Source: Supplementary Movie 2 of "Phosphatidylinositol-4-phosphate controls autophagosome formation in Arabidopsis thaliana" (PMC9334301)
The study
The authors use drugs and mutants to test whether the lipid PI4P, made by PI4-kinases, has a role in autophagy in Arabidopsis seedlings, mainly in roots.

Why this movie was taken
It belongs to a set of three checking the state of the cells under the treatments used: nutrient-rich medium, starvation with solvent, and starvation with the PI4-kinase inhibitor PAO. This one is the solvent control: seedlings spent 30 min in liquid medium without nitrogen and carbon (-NC) plus DMSO, then were stained with propidium iodide. The view is live confocal imaging of root epidermal cells, single panel. Green is GFP-ATG8a, a protein that is cytosolic or attached to autophagosomes and their precursors. Magenta is propidium iodide, a dye kept out of cells with an intact plasma membrane. The paper states 30 frames over 145 s (about 5 s apart); this file has 27 frames. No clock is printed. Scale bar 10 µm.

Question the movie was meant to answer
In starved control root cells, how is GFP-ATG8a distributed, does the cell content move, and where is the propidium iodide?

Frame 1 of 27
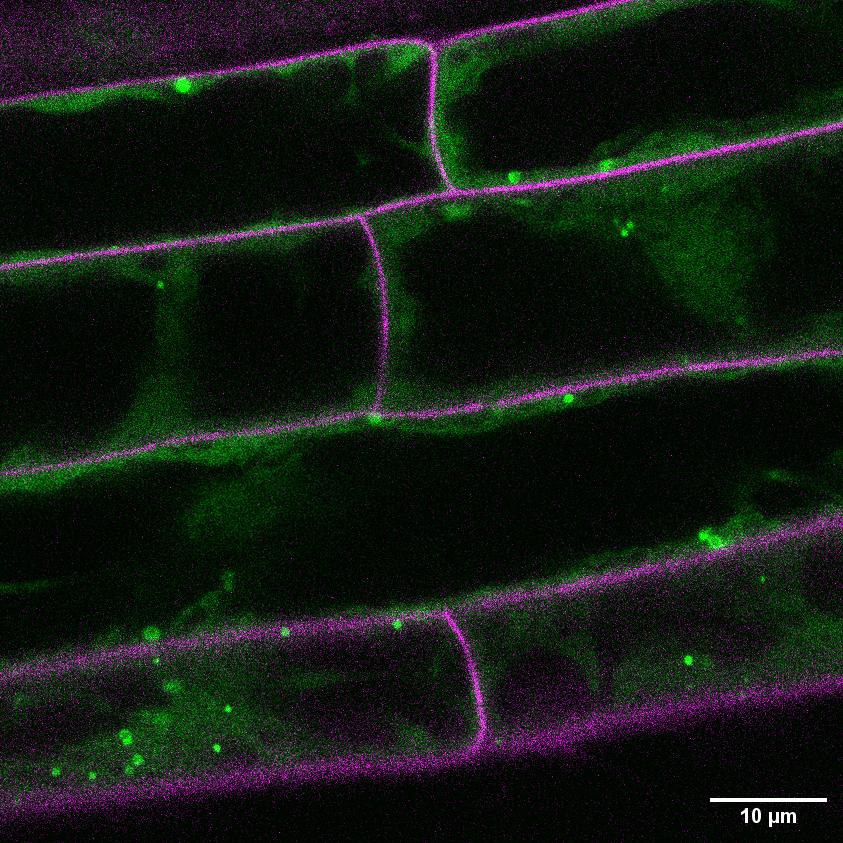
These root epidermal cells have been without nitrogen and carbon for 30 minutes, a condition that in plants is known to lower TOR signalling and induce autophagy. ATG8a is then coupled to the lipid phosphatidylethanolamine on a growing cup of membrane, the phagophore, which closes into an autophagosome and delivers cytoplasm to the vacuole for recycling. The study asks whether PI4P supports this process; these solvent-treated cells provide the baseline for the PI4-kinase inhibitor.

Each cell is mostly central vacuole, dark because it holds no detectable GFP, so the cytoplasm is squeezed into a thin layer against the wall and into strands and sheets crossing the vacuole. GFP-ATG8a fills this cytoplasm diffusely, and a smaller share is concentrated in bright dots about 1 µm or less across, some clustered and one near the lower right apparently ring-shaped. These are probably phagophores and autophagosomes, though one frame cannot exclude aggregates. Their abundance in the lowest cells may partly reflect an optical section grazing the cortical cytoplasm.

Propidium iodide outlines the walls, with no stained nuclei, so the plasma membranes appear intact. The strands suggest an organised, living cytoplasm, but whether it streams must come from later frames.

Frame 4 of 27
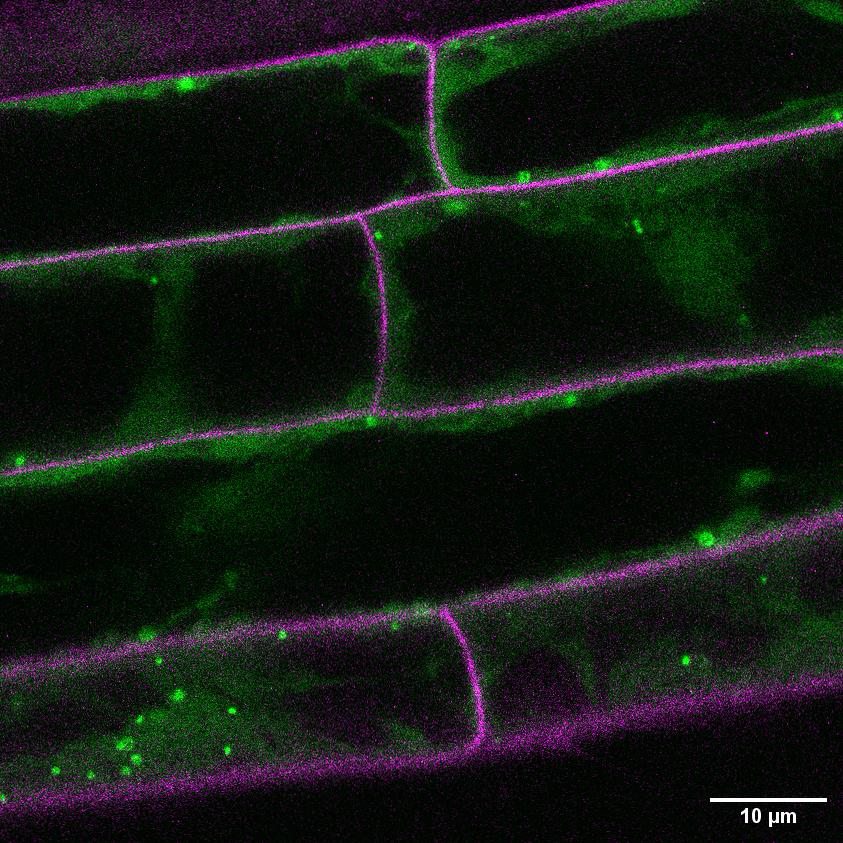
The cytoplasm is moving inside these cells, so they are alive and active as well as intact. While the walls hold still, GFP-ATG8a bodies shift by roughly 1 µm in about 15 s. Those along a shared wall creep different distances, and the small group beside the broad cytoplasmic mass regroups from a cluster into a short pair, so the root as a whole is not drifting. The strand spanning the vacuole near the upper cross wall also changes shape. Such movement probably reflects myosin-driven flow along actin, plus local jostling. These bodies move much more slowly than the several µm per second reported for rapid streaming in plants.

Several larger bodies now show a dimmer centre, most clearly beside the lower right wall. This favours ATG8a on membrane around cargo, as in autophagosomes, over solid aggregates. A dot newly visible beside the middle cross wall may simply have moved into the optical section. Propidium iodide remains at the walls.

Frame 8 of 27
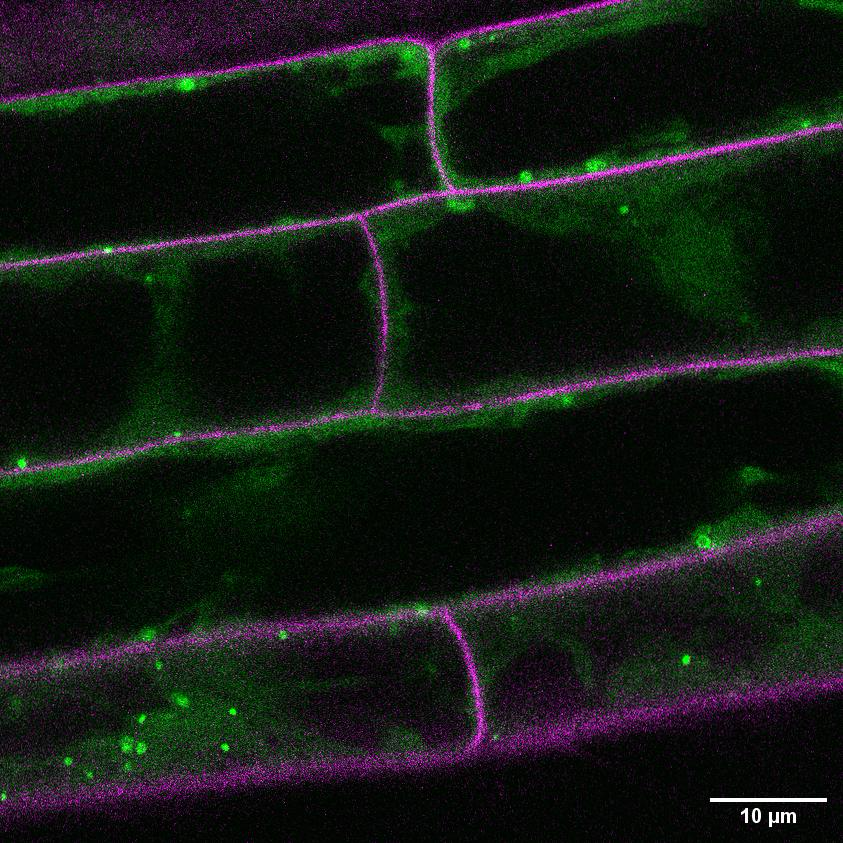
The cytoplasm keeps remodelling while most GFP-ATG8a bodies barely travel, which suggests local transport along a partly anchored cortex rather than one stream carrying everything. Over about 20 s, a body along the upper right wall covers nearly 3 µm, while neighbours on the same wall move less than 1 µm. Beside the broad cytoplasmic mass, the pair drifts about 2 µm and one partner dims to a faint trace, so it is probably leaving the optical section. The strand at the upper cross wall shrinks within about 5 s to a stub, so it either retracted or swung out of focus.

In the same cell as the broad mass, a dot about 0.5 µm across appears near 20 s in the dark vacuolar space, over 2 µm from any visible cytoplasm, and is gone 5 s later. ATG8 is known to stay on autophagic bodies released into the vacuole [PMC9083259], so this may be one, but a fast body on a strand too thin to see would look the same.

The body by the lower right wall now shows a clear ring about 1.4 µm across, strengthening the case for ATG8a on membrane around cargo. Autophagosomes probably take longer than seconds to form, so dots appearing or vanishing here, such as the one lost beside the middle cross wall, more likely moved in depth. Propidium iodide still marks only walls.

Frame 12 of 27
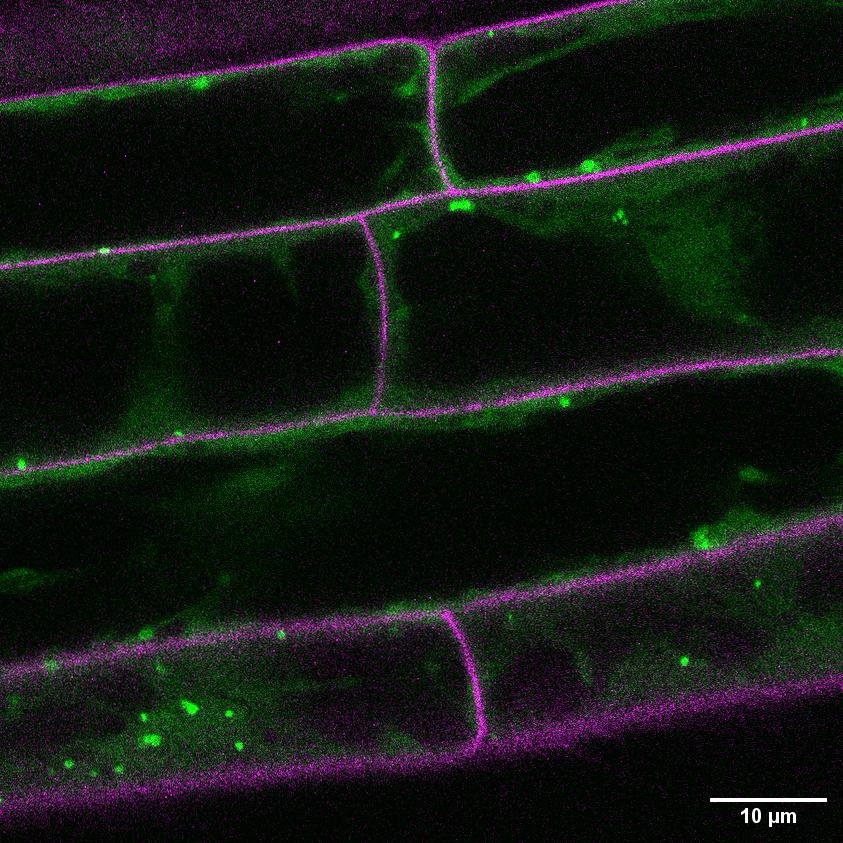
The GFP-ATG8a bodies are being moved individually in this interval, in keeping with local, independent transport rather than a shared current. In the lowest left cell, two bodies about 1 µm across each travel 1.5 to 2 µm the same way; the trailing one catches up, and within about 15 s their centres close from about 1.4 to 0.6 µm, so the two touch or overlap. On the upper wall, two others keep approaching each other by about 0.5 µm each in 10 s and then stop, which a single uniform flow could not do. Opposing actin tracks or jostling by neighbouring organelles could. Above them, strands near the upper cross wall thin, break contact and reappear elsewhere, so the cytoplasm is still remodelling.

Beside the broad cytoplasmic mass, the partner that had dimmed brightens again and a third dot joins, which favours passage through the optical section. A dot near the middle cross wall brightens over about 10 s, and an elongated body below the upper junction becomes brighter and two-lobed. Focus or clustering is likelier than new assembly, although added ATG8a cannot be excluded. The lower right ring is still clear early in the interval and blurs by its end, probably by tilting or shifting in depth. Propidium iodide stays at the walls.

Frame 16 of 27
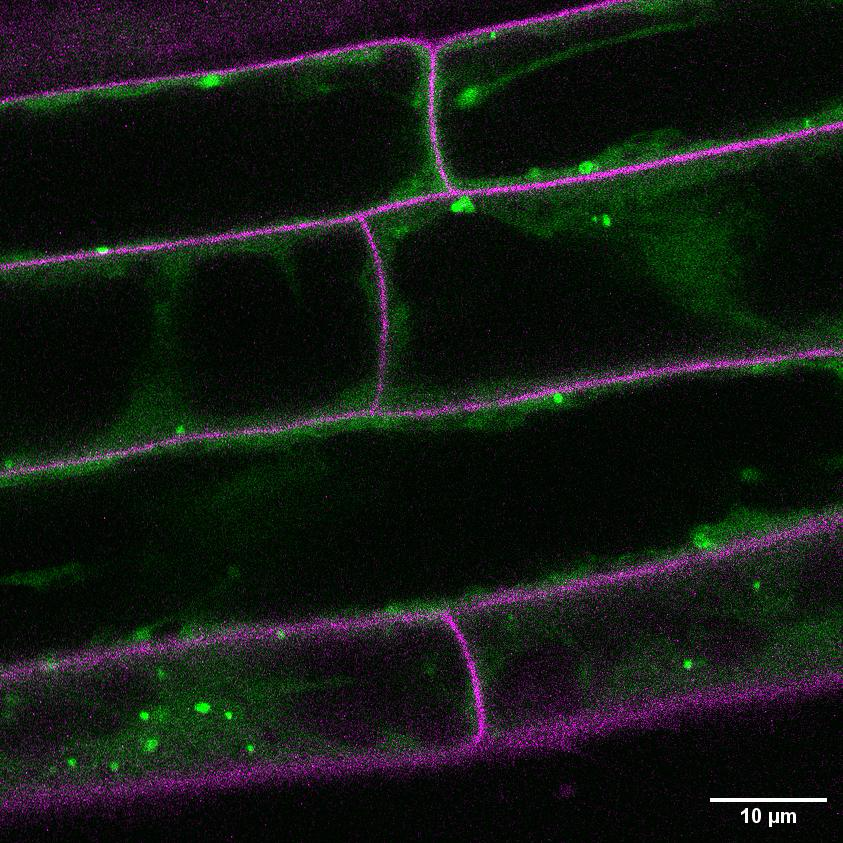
A transvacuolar strand is now carrying material through the cell right of the upper cross wall. A bright GFP-ATG8a body comes into view on the strand and, over about 10 s, moves about 1.7 µm toward the cross wall, a little under 0.2 µm per second. This fits transport along actin in the strand, although the strand itself also reshapes and may carry the body with it. The body ends broader and more diffuse, so it could be an autophagic structure drifting out of focus or a cytoplasmic swelling.

In the lowest left cell, the two touching bodies become a single spot within about 5 s and stay so. Their combined signal falls by about a third at the same time, so one more likely slid out of the optical section or behind the other than fused with it. Elsewhere in that cell transport stays patchy: two bodies advance 0.7 to 1 µm while close neighbours hardly move. The dot beside the middle cross wall fades within about 5 s to a faint blur, too abruptly for a typical turnover cycle, which supports focus as the cause of its earlier brightening. The cluster of three regroups into a bright body with a smaller companion. Propidium iodide remains at the walls, with no nuclei stained.

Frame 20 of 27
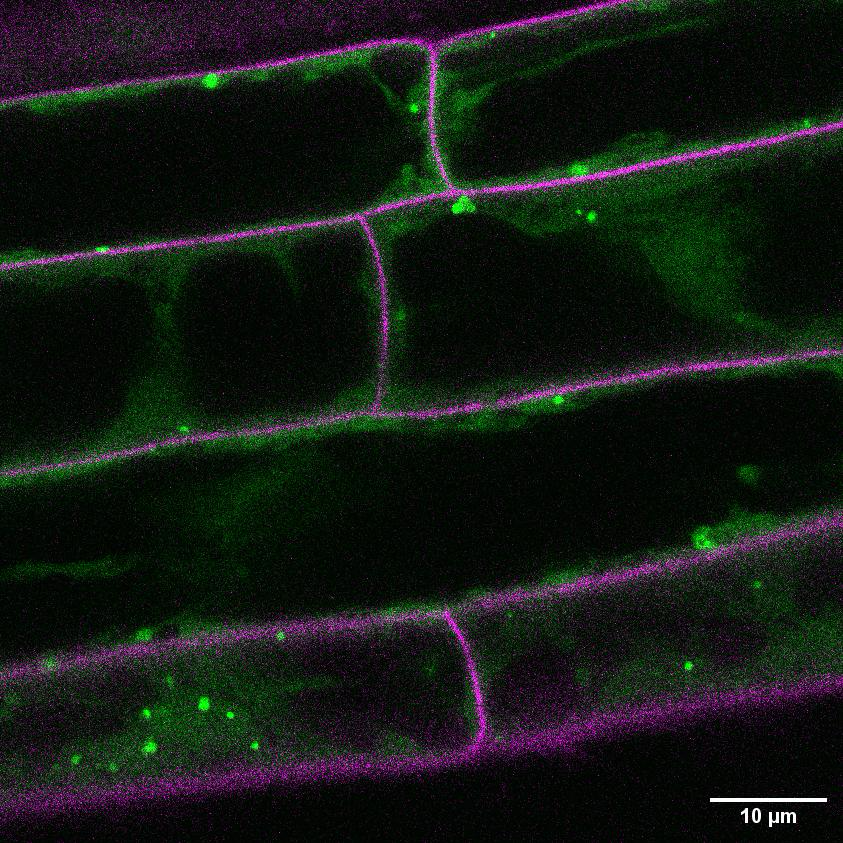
Traffic through the cytoplasm now concentrates around the upper cross wall. In the cell to its right, the GFP-ATG8a body that travelled along the strand spreads into a diffuse mass within 5 s. A compact bright body reappears there about 10 s later, then is lost again, which suggests passage through the optical section rather than breakdown. In the cell to its left, a thin strand comes into view, and a second body brightens on it. A faint spot was already there while its neighbour was bright, so these are probably separate bodies; an autophagosome is far too large for plasmodesmata.

The pair beside the broad cytoplasmic mass drifts about 1.3 µm in 20 s with its spacing nearly unchanged, as if carried by one patch of cytoplasm or a shared track. Most bodies in the lowest left cell move less than 0.5 µm, so transport remains local. The lower right body again shows a dimmer centre, supporting tilt or focus as the reason its ring was lost. Propidium iodide remains at the walls.

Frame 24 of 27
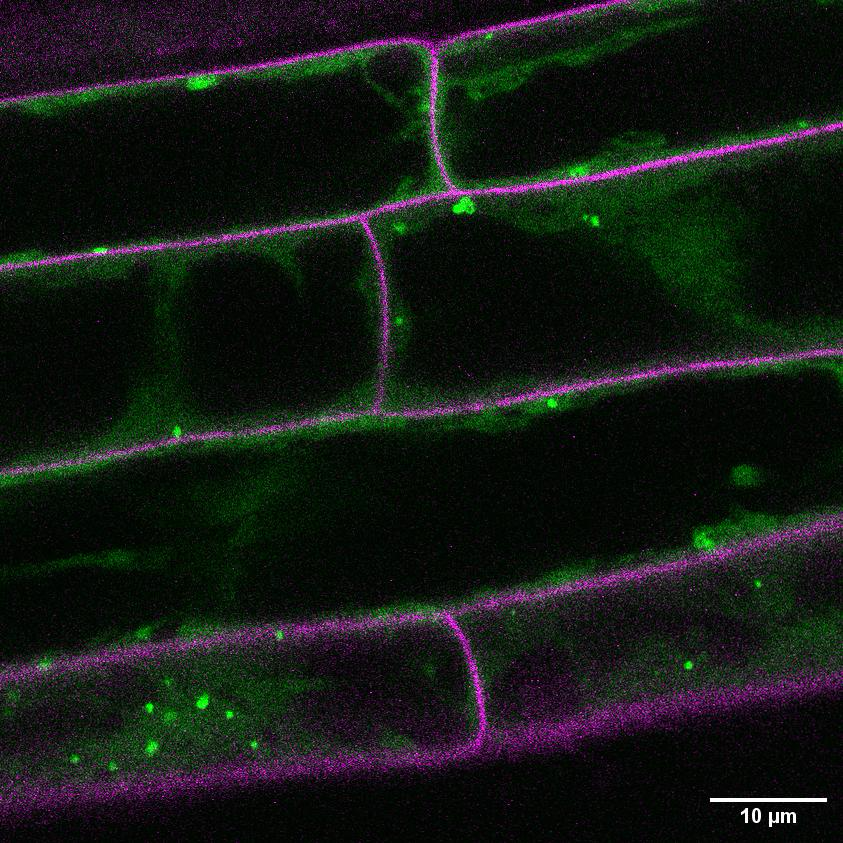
The cytoplasm is still bringing individual GFP-ATG8a bodies in and out of view. Midway along the middle cross wall, a body sharpens within about 5 s where only a faint trace was visible before, and then persists. It lies about 7 µm from where the earlier dot faded, so it is almost certainly a different body. Near the upper end of that wall, the blur left by the earlier dot brightens over about 15 s into a compact body again. It is probably the same body back in focus, though recruitment of ATG8a cannot be ruled out. Left of the upper cross wall, the body on the strand fades over 15 to 20 s.

To its right, the diffuse mass gives way to a thicker strand, so cytoplasm is redistributing across the vacuole. The pair beside the broad mass closes slightly, from about 1.1 to 0.9 µm, so the two are not rigidly linked, despite their earlier joint drift. The body on the uppermost wall elongates, by deformation or by overlap with another. Most bodies in the lowest left cell barely move. Propidium iodide remains at the walls, so membranes still appear intact.

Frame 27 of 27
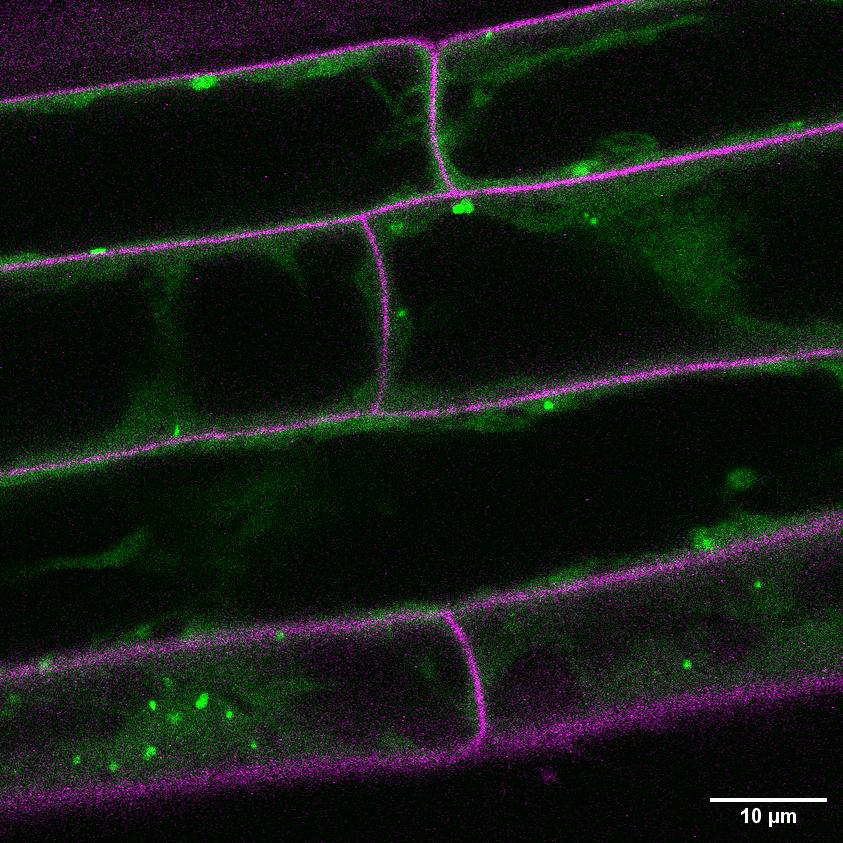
The cytoplasm keeps reorganising to the end. In the large cell above the lowest file, a strand crossing the vacuole bears a swelling that is largest for about 5 s, then thins as the strand tip bends away from the lower wall. In the cell right of the upper cross wall, a loop of cytoplasm about 5 µm wide, already recognisable against the side wall, now encloses a clearer dark space, probably a fold around vacuole or an organelle. GFP-ATG8a bodies still move locally: the one midway along the middle cross wall creeps about 0.6 µm, while most in the lowest left cell shift by less than 0.5 µm. The body near that wall's upper end blurs again within about 5 s, supporting passage through focus over new assembly.

Over some 130 s, these starved control cells thus keep ATG8a both diffuse and on discrete, sometimes ring-like bodies, within moving cytoplasm. Propidium iodide stays at the walls with no stained nuclei, so the cells appear intact and alive. Autophagic delivery to the vacuole, and any PI4P requirement, cannot be judged from this movie alone.

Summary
After 30 min without nitrogen and carbon, these vacuolate root epidermal cells hold GFP-ATG8a both diffusely in a thin cytoplasm and on discrete bodies. In starved plant cells, ATG8 is lipidated onto phagophores and autophagosomes, so these bodies are probably autophagic. One beside the lower right wall supports this, with a clear ring of about 1.4 µm near 35 s. By 15 s the bodies were shifting against fixed walls, and by 35 s one had moved nearly 3 µm while neighbours on its wall moved less than 1 µm. Between 35 and 60 s two bodies in the lowest left cell travelled 1.5 to 2 µm, met and became one spot with less total signal, so overlap or focus is likelier than fusion. Around 65–75 s a body approached the upper cross wall along a transvacuolar strand at just under 0.2 µm per second. From 95 to 130 s strands thinned, swelled and bent, while most bodies in the lowest left cell barely moved. This patchy pattern probably reflects local actin–myosin transport with partial anchoring. Many bodies appeared or vanished within seconds, more likely crossing the optical section than forming or degrading.

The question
The movie answers it clearly for distribution and movement. GFP-ATG8a is diffuse in cortical cytoplasm and strands and concentrated in bodies (all frames; ring in frames 8 and 9). The vacuoles hold no detectable diffuse GFP; one dot of about 0.5 µm appears in the vacuolar space in frame 5 alone and cannot be assigned. Cell content moves, locally and unevenly: compare frames 1 and 8, and the strand in frames 16–27. Motion much faster than the 5 s sampling would be missed. Propidium iodide outlines walls, with no stained nucleus visible in any frame, so plasma membranes appear intact. The haze over the lowest cells and beyond the uppermost wall is probably out-of-focus wall, making exclusion less certain there. The movie answers only partly whether the bodies are autophagosomes, and shows neither induction nor a PI4P requirement.

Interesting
The body below the upper junction is faint at 0 s, bright and two-lobed by about 55 s, three-lobed by 95 s, and still bright at 130 s. Bodies may be clustering or gaining ATG8a; a lasting focus change is equally plausible, so my confidence is low. Fast z-stacks with an early marker such as ATG5 would separate these.

Mobility differs between bodies in one cell, even along one wall, and also changes in the same body. The one on the upper right wall runs about 2.5 µm in 15 s and then almost stops, and several in the lowest left cell move until about 75 s and then stay nearly still. Bodies may therefore switch between being carried and being held, perhaps at ER or cortical actin. The difference is clear, its cause unknown. Tracking with actin and ER markers, with and without latrunculin B, would test this.

Near the lower right wall, a weakly labelled cytoplasmic profile in the vacuolar space is irregular at 35 s, shrinks to a small round spot near 75 s and regrows to about 2.4 µm by 130 s. It is probably a strand seen end-on, though cytoplasm enclosed by a tonoplast fold is possible; confidence is moderate that it is not an autophagosome. A tonoplast marker imaged in 3D would decide.

